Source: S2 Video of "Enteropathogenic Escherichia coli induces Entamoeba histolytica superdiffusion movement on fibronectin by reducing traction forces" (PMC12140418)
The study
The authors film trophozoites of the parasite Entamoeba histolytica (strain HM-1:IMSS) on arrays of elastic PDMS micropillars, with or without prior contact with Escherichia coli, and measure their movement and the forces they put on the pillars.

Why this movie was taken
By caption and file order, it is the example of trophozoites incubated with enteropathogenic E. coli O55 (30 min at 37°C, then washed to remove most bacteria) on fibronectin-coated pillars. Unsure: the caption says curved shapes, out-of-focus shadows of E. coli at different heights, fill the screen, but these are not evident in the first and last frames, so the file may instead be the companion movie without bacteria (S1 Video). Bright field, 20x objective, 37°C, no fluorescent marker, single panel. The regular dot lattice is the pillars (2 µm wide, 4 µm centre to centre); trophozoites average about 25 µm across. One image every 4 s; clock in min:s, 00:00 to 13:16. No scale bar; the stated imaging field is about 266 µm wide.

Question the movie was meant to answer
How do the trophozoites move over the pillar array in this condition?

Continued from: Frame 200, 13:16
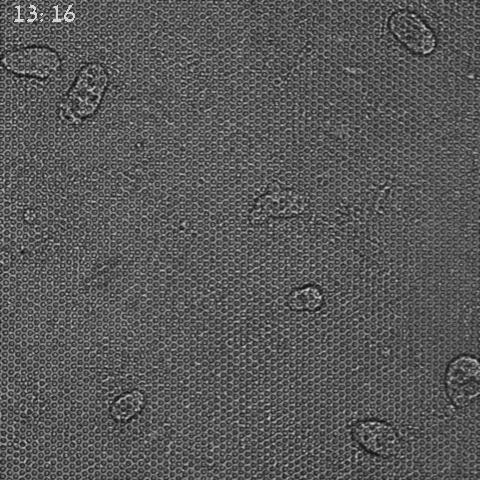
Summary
*Entamoeba histolytica* trophozoites crawl over flexible pillars, amid abundant *E. coli*, by repeatedly opening a front, filling it with cytoplasm and drawing in the rear. Actomyosin contraction probably pressurizes the cytoplasm, and blebs or adhesive spreading probably form the front. Most cells begin compact at 00:00 and travel on diverging paths by 01:24, which rules out simple drift. They turn by opening a front on the flank, as the central cell does at 06:36–06:56. Two cells slide past each other from about 04:32 to 06:00. Other pairs stay in contact longer (06:52 to about 09:12, and 11:20 to about 13:12), then separate without visible fusion, engulfment or tethers. Rear processes shrink or vanish at 07:44–07:52 and 09:00–09:04, consistent with adhesion release. The cell that entered at the bottom around 09:12 is the fastest, at roughly 47–69 µm/min over several intervals, while the lower-right cell reshapes with little travel. Curved bacterial rods fill the field throughout and rearrange within seconds. Larger strands touch cells (03:08–03:16, 03:36–04:20, 12:52–12:56) and move clear; none is visibly captured.

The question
The movie answers for movement, not for force. The trophozoites move actively and individually, alternating compact and extended shapes. They change direction, yet most make real progress: typical speed over 40 s is about 12 µm/min (median of nine cells, 4–59), and five cells followed for nearly all of the movie end about 50–270 µm from their starts. Fronts extend and fill within about 10–20 s. Frames at 00:00–01:24, 06:36–06:56 and 12:44–13:16 show this best. The rods, absent from the companion film without bacteria, confirm the *E. coli* condition. In that film the amoebae move at about 3 µm/min and those followed throughout end only about 3–35 µm away, often reshaping in place. The difference fits a bacterial effect, but one field per condition cannot establish it. Pillar bending is not resolved: apparent shifts at the cell margins, about 0.1 µm, barely exceed the roughly 0.07 µm background, much of it probably from passing bacteria.

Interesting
1. Touching cells make new fronts along their neighbour or away from it (07:12–09:12, 11:20–13:16). This could be mechanical obstruction or contact-triggered repolarization. The redirection is fairly certain, the cause is not. Cells could be tested against inert beads, fixed trophozoites and live ones, with front angles compared to isolated cells.

2. The fastest cell repeatedly fades while its neighbours stay sharp (11:08–11:40, 13:16), and rods fan out behind it (12:28–12:44). It may flatten during fast runs, changing its pillar contact, and its rear may hold bacteria. Confidence is low to moderate, since rods around the cell also break up its outline. Confocal membrane imaging with labelled bacteria and pillar tracking would test both.

3. Many cells keep their course: net distance is about 0.9 of path length for the upper-left, newcomer, lower-left and small cells, despite prolonged contacts, against about 0.1–0.4 for cells followed through the companion film. Bacterial contact may favour persistent polarity. Confidence is low to moderate, because position error lowers the ratio in slow cells and there is one film each. Tracking many cells per condition, including killed bacteria or bacterial medium alone, would separate speed from persistence.

